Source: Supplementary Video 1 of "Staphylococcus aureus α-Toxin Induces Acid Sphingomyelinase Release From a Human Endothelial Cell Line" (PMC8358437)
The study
The authors treat cultured endothelial cells with purified α-toxin, a pore-forming toxin, or with sterile S. aureus culture supernatant (SNT), and test whether this sets off responses linked to plasma membrane repair.

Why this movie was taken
To follow cytosolic calcium live. Human lung microvascular endothelial cells (HuLEC) carry the calcium dye Fluo 3-AM (green, brighter when calcium rises). Confocal, 63x objective, one frame per 7.5 s, clock 0 to 12.38 min. Seven panels. Top, left to right: Ctrl; 0.5 µg/ml α-toxin; 5% SNT of wild-type strain JE2; 5% SNT of JE2 Δhla (no α-toxin gene). Bottom: Δhla SNT plus 0.5 µg/ml α-toxin; streptolysin O (SLO, another pore-forming toxin; label 0.2, caption 0.4 µg/ml); 500 nM ionomycin (calcium ionophore); then an empty panel with the clock. Treatment was added during filming, after three frames by the caption (Methods: ten). No scale bar.

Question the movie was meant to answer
Does cytosolic calcium change under each treatment, when and in which cells, and does it differ with or without α-toxin?

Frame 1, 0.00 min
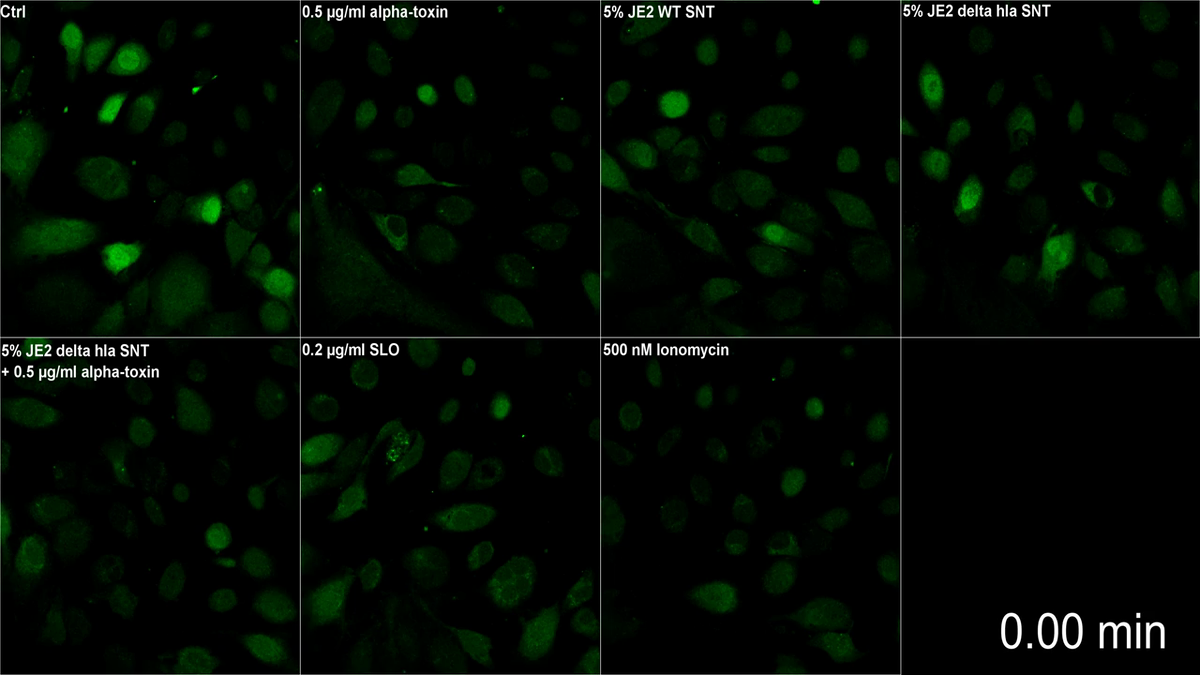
These lung microvascular endothelial cells are at rest: they hold cytosolic calcium near 100 nM against a more than thousandfold higher concentration outside, using plasma membrane and ER pumps and a tight membrane. A hole in that membrane lets calcium rush in, and in many cells this influx triggers repair through lysosome exocytosis, annexin binding and shedding of damaged membrane. The treatments breach the barrier differently. From other work, α-toxin binds ADAM10 and assembles narrow heptameric pores, SLO forms far wider pores in cholesterol-containing membrane, and ionomycin carries calcium across without a pore. The wild-type and Δhla supernatants, with α-toxin added back to the latter, test whether any response to secreted products needs α-toxin.

Treatment has not yet been added, and Fluo-3 is mostly dim in every group, with a few brighter cells, most obviously among the controls. Because Fluo-3 is not ratiometric, those differences may reflect dye loading or cell thickness as much as calcium, so each cell must be judged against its own start. Dye fills most cell bodies diffusely, but one cell in the SLO group holds bright puncta, probably dye trapped in vesicles or an already unhealthy cell, so its puncta cannot be blamed on toxin.

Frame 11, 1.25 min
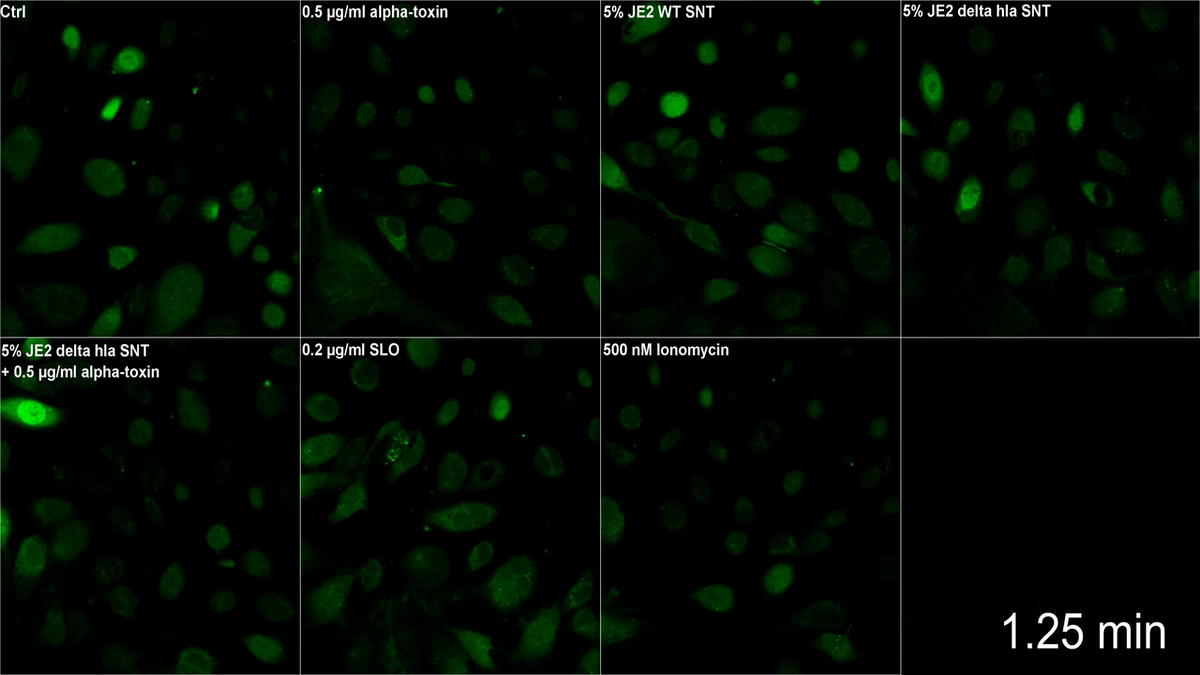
These endothelial cells are producing brief, mostly unsynchronised calcium transients, probably spontaneous IP3-driven release from the ER that pumps then reverse. One control cell and one Δhla-supernatant cell that began bright dim within about 25 s, so at least some of the early brightness was calcium rather than dye loading. Other cells flash and fade in the control, wild-type supernatant and ionomycin groups. In the α-toxin group, several neighbours brighten together near 0.9 min and most are dim by 1.0 min, probably a signal shared through gap junctions or released ATP; such a quick, local recovery does not suggest lasting pores.

No group shows a sustained rise, and the ionomycin cells stay dim, which favours addition after ten frames over three. At 1.25 min the control dims together with its debris, suggesting a focus shift from adding medium. One cell given Δhla supernatant plus α-toxin now flares through cytoplasm and nucleus, but a single flash cannot be credited to toxin.

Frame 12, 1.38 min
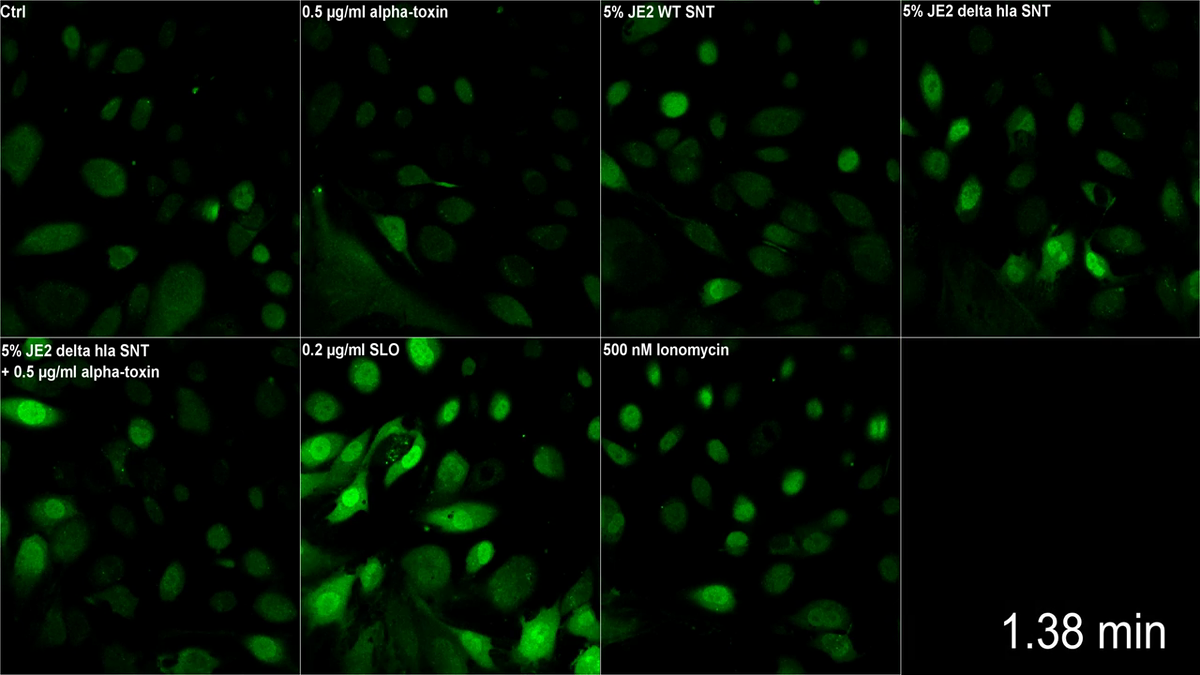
The SLO and ionomycin cells now let calcium into the cytosol almost together: within one 7.5 s interval nearly all cells in both groups brighten about threefold, nuclei included, as calcium spreads through nuclear pores (Fluo-3 often looks brighter there). This breadth sets it apart from the earlier scattered flashes, and the timing supports addition after about ten frames. Ionomycin carries calcium across membranes, including out of the ER; SLO cells probably have their first pores, though ER release may add to the rise. The SLO cell with puncta and a neighbour with a dark nucleus stay dim, so they either resist the first influx or hold little usable cytosolic dye.

With α-toxin alone, one spindle-shaped cell flares and only a handful of others rise, so no population-wide influx has begun. About half of the Δhla-supernatant cells also rise, most strongly a cluster of neighbours, which cannot be due to α-toxin; other secreted products, the flow of added medium or cell-to-cell signalling could explain it. Nearly half of the cells given Δhla supernatant plus toxin brighten as well, while control cells rise and fall without a net change. Only later frames can show which rises last.

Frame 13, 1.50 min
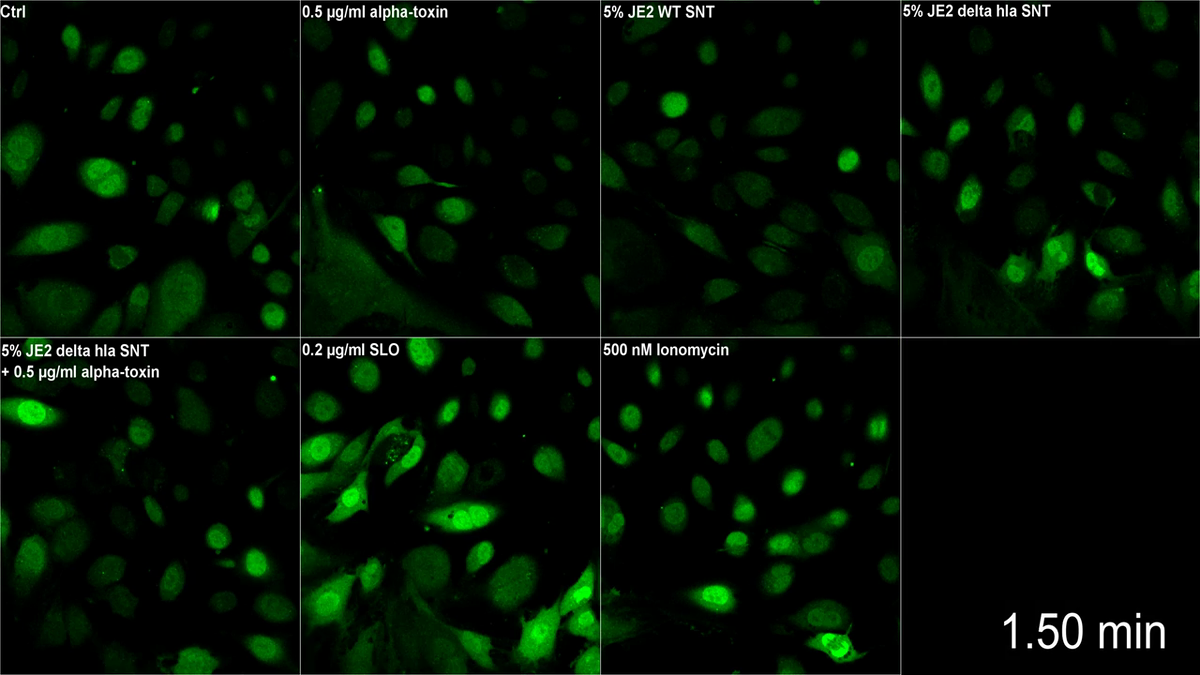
Calcium entry has become sustained in the SLO and ionomycin groups, and ionomycin is still recruiting. Nearly every cell that rose at 1.38 min is still bright. Under ionomycin, a large, almost dark cell fills in, another near the lower edge flares strongly, nucleus included, and over half of the cells climb further. An SLO spindle cell now shows two bright nuclei. The lag probably reflects how fast ionophore or enough pores reach each membrane, and how well pumps resist. The dark-nucleus SLO cell stays dim.

The act of adding fluid is also stirring the cells. About two thirds of control cells brighten within this interval, as do many Δhla-supernatant cells, so shear, released ATP or a returning focus can raise the signal with no toxin present. More than half of the α-toxin cells rise now too, and with this control beside them that cannot yet be called pore formation, for which the toxin must first bind and assemble. Wild-type supernatant cells do not share this wave; several bright ones fall back while another rises.

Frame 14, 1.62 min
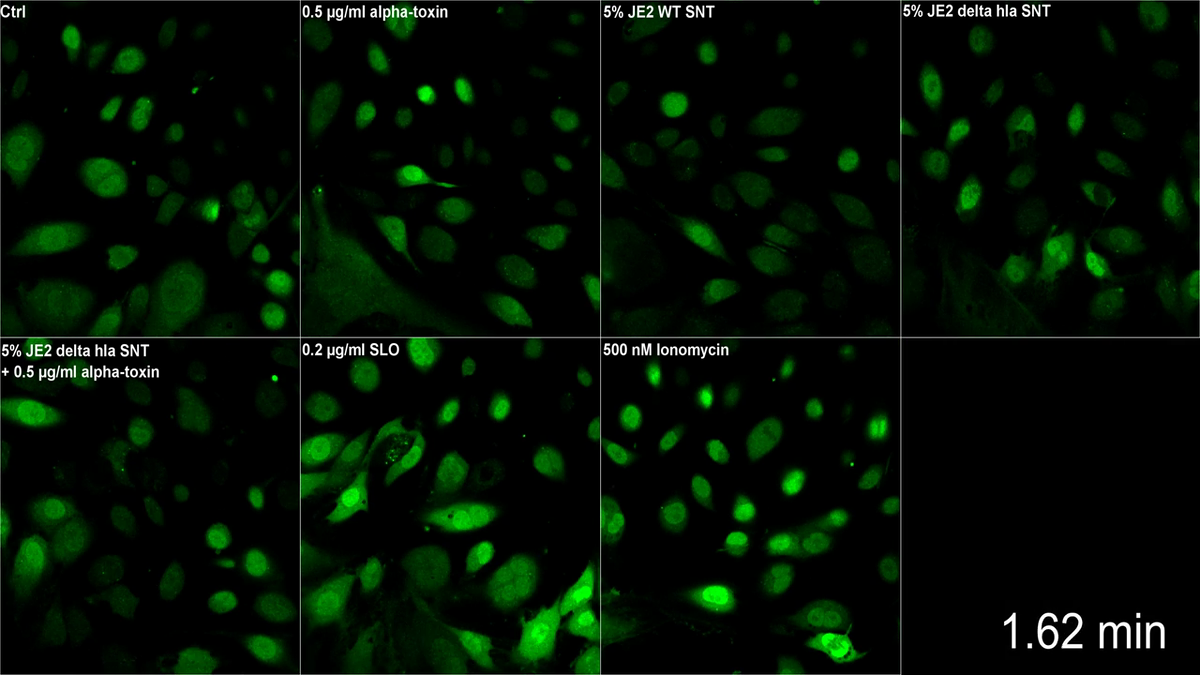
The SLO cells have reached a plateau while the ionomycin cells are still filling. In SLO few cells change and the cell with two bright nuclei eases back slightly, perhaps through pumping, buffering or early pore removal, though one frame cannot separate these. Under ionomycin more than half of the cells climb by another quarter or more, so carrier-driven entry still exceeds clearance. The dark-nucleus SLO cell still does not respond.

The α-toxin cells now brighten as a population: roughly nine in ten stand well above their own start, including the spindle-shaped cell and two small compact cells. In the control about four in ten do so, so the toxin group's response is broader than addition alone gave in that field. Delta-hla supernatant, with or without toxin, also holds about two thirds of its cells up, so early toxin pores are possible but not shown. The bright cell given Δhla supernatant plus toxin is falling as two others rise. In wild-type supernatant the brightest cells dim while a spindle-shaped neighbour rises, so calcium there still comes and goes.

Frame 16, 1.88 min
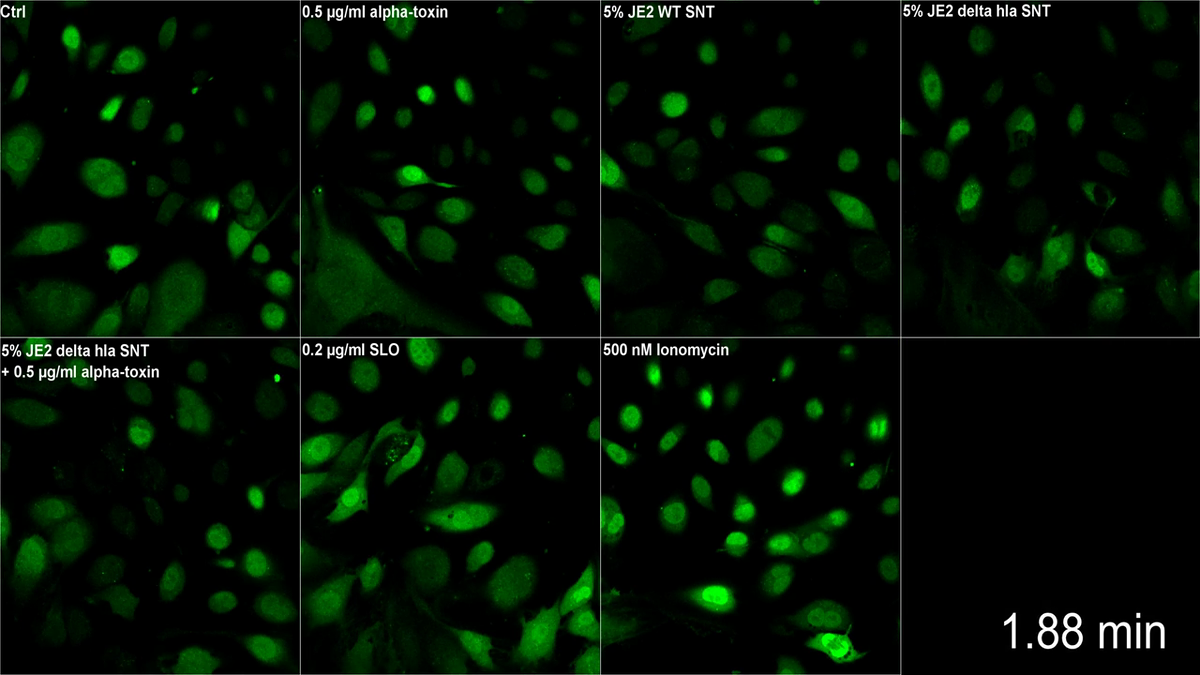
The SLO and ionomycin responses begin to part. Ionomycin cells reach their peak, about five times their start, as the ionophore keeps carrying calcium across their membranes. Many SLO cells instead ease back, most clearly cells at the lower edge and the central spindle with two bright nuclei, though they stay well lit. Pumps, ended ER release or early pore removal could explain this, but SLO pores are wide enough to let Fluo-3 itself escape, so dimmer need not mean less calcium.

The α-toxin cells hold their shared rise: about nine in ten are still well above their start, and a few more climb. That persistence could suit leaks, although the control also still has about four in ten cells raised. One control cell flares at 1.75 min and has partly fallen by 1.88, while a compact neighbour stays up. In wild-type supernatant, calcium signalling becomes more frequent, with well over a third of cells brightening as the spindle-shaped one fades. With Δhla supernatant plus toxin the bright cell near the edge returns to dim as others brighten.

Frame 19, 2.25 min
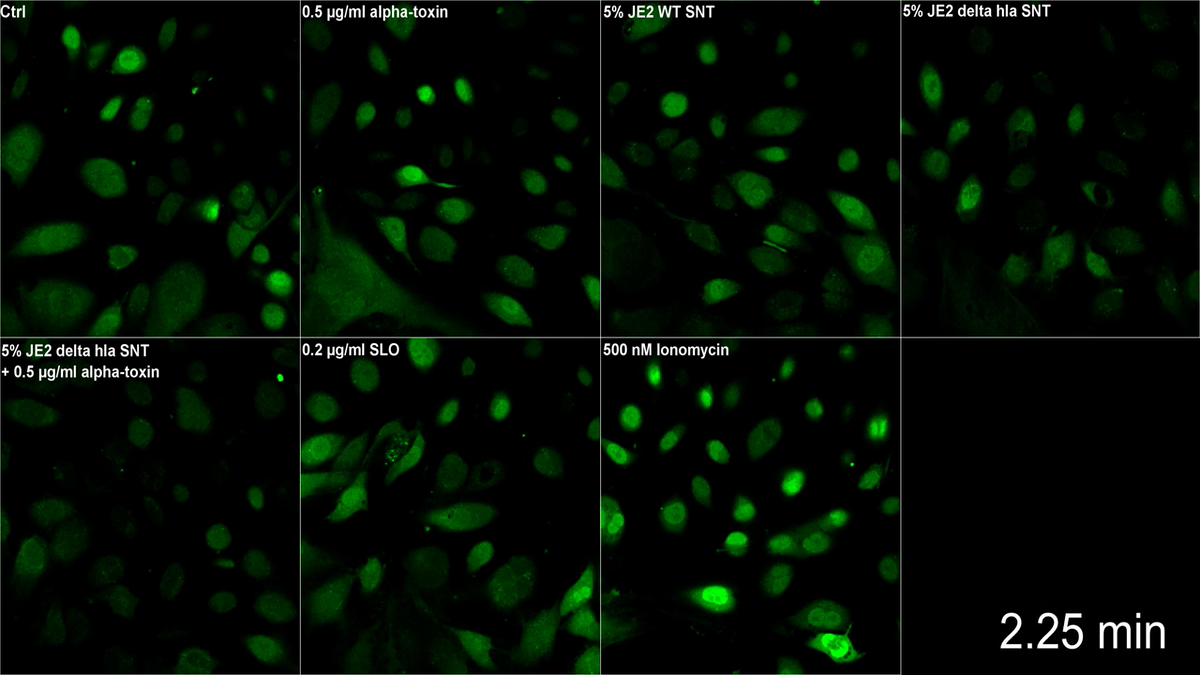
The cells given Δhla supernatant plus α-toxin are clearing calcium as a group. The brightest cell of 1.88 min fades by 2.00, a second falls between 2.00 and 2.12, and by 2.25 nearly all are dim, although nearby debris stays bright, which makes a focus loss unlikely. Pumps have probably outpaced ER release that has ended, so these membranes still hold the gradient and α-toxin has not opened a lasting, population-wide leak here. The cells in Δhla supernatant alone also settle, about two thirds of them dimming, so the response to addition is reversible with or without the toxin.

The α-toxin-only cells are slower to recover: most ease a little, yet nearly nine in ten remain well above their start, and none brighten anew. Control cells still signal, one rising as more fall, and in wild-type supernatant a large cell at the edge and a central one brighten while others fade.

SLO cells keep dimming, losing about a quarter of their signal since 1.88 min, whereas ionomycin cells ease only slightly from their peak. This strengthens the divergence, but SLO recovery through pumping or repair still cannot be separated from dye escape.

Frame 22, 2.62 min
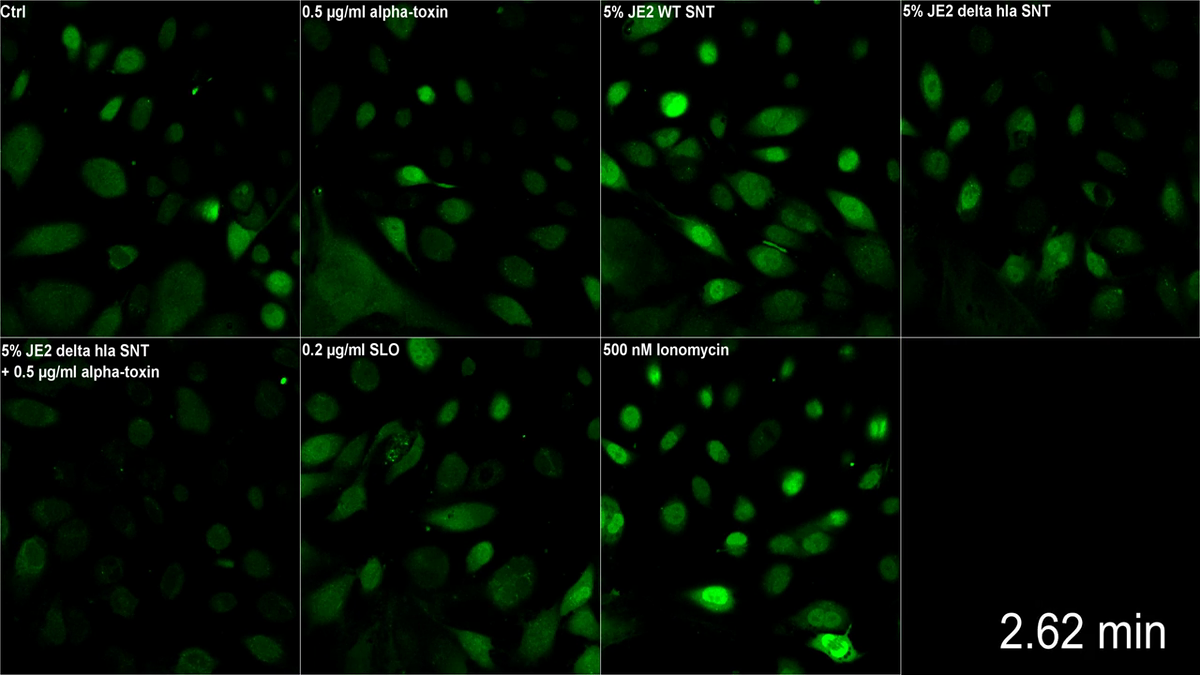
The endothelial cells in wild-type supernatant now raise calcium across the field. In about 20 s some three quarters of them brighten, cell after cell rather than all at once: the lower cell of a closely apposed pair by 2.38 min, the round cell near the top over successive frames, and a dim spindle-shaped cell by 2.50, nucleus included. Some responses still reverse: the pair's upper cell rises and fades, and a large edge cell dips, recovers and dips again. This mixture suits asynchronous ER release, perhaps spread by ATP or gap junctions, with influx beginning in many cells.

α-Toxin is not yet the clear cause, because the cells given toxin alone are losing their first rise, by about a quarter, and those given Δhla supernatant plus toxin remain dim. Some Δhla-supernatant cells also brighten again, though more modestly, while about half of the control cells dim.

Ionomycin cells ease from their peak, and a large one fades almost to its start, so pumping or dye loss can lower the signal even there. SLO cells keep dimming.

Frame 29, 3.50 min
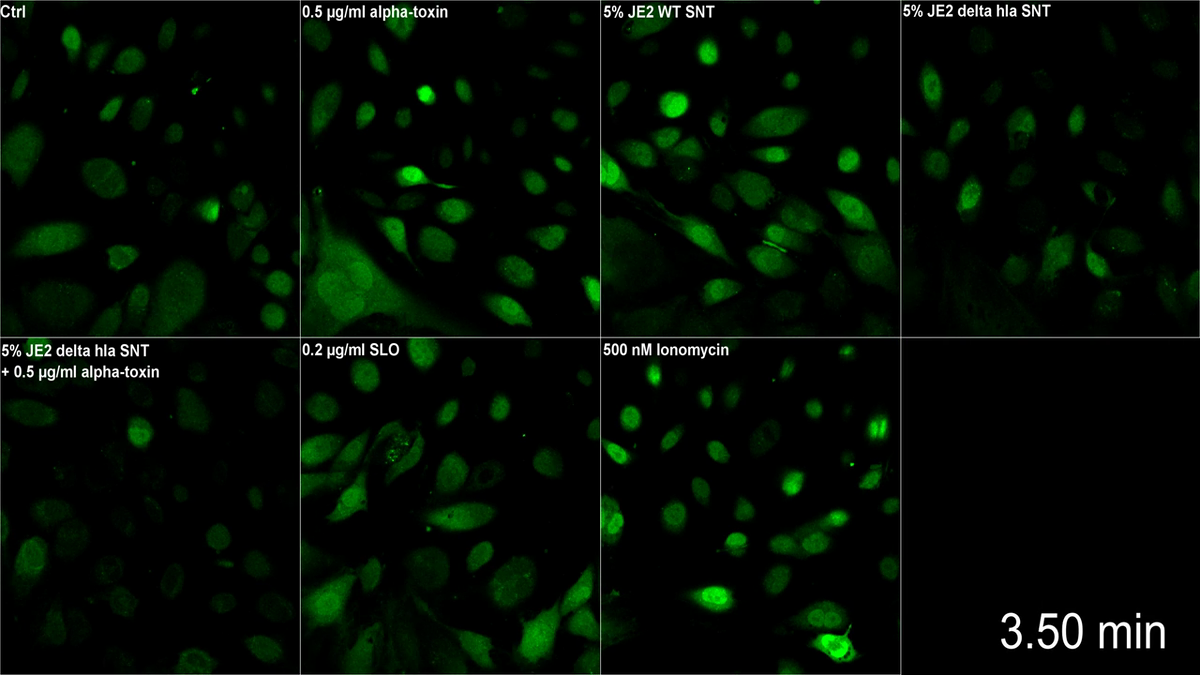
The α-toxin cells have begun a second, shared calcium rise, about two minutes after the probable addition. From roughly 2.75 min almost every cell climbs, to about 1.6 times its 2.62 min level: the large spreading cell brightens smoothly with its nuclei becoming distinct, a spindle-shaped cell at the lower edge stays up, and dim oval cells fill. The first rise came with addition and partly faded as it did in other groups, but this one has no counterpart in the control. The delay suits pore assembly: from other work, α-toxin pores open a path for extracellular calcium (PMC3717774), though ER release may contribute. With Δhla supernatant plus toxin, mainly one cell flares at 3.50, so the add-back does not yet match toxin alone.

SLO cells start a second, staggered rise: the spindle-shaped cell beside the one with puncta and a lower-edge cell brighten by 3.25, then a round upper cell by 3.50. These cells therefore still hold usable dye, so dye escape alone cannot explain their earlier dimming; partial recovery followed by new pores or ER release is likelier.

Ionomycin cells drift down slightly. Control cells still flash briefly while dimming overall, wild-type supernatant cells stay raised with some turnover and Δhla-supernatant cells dim further.

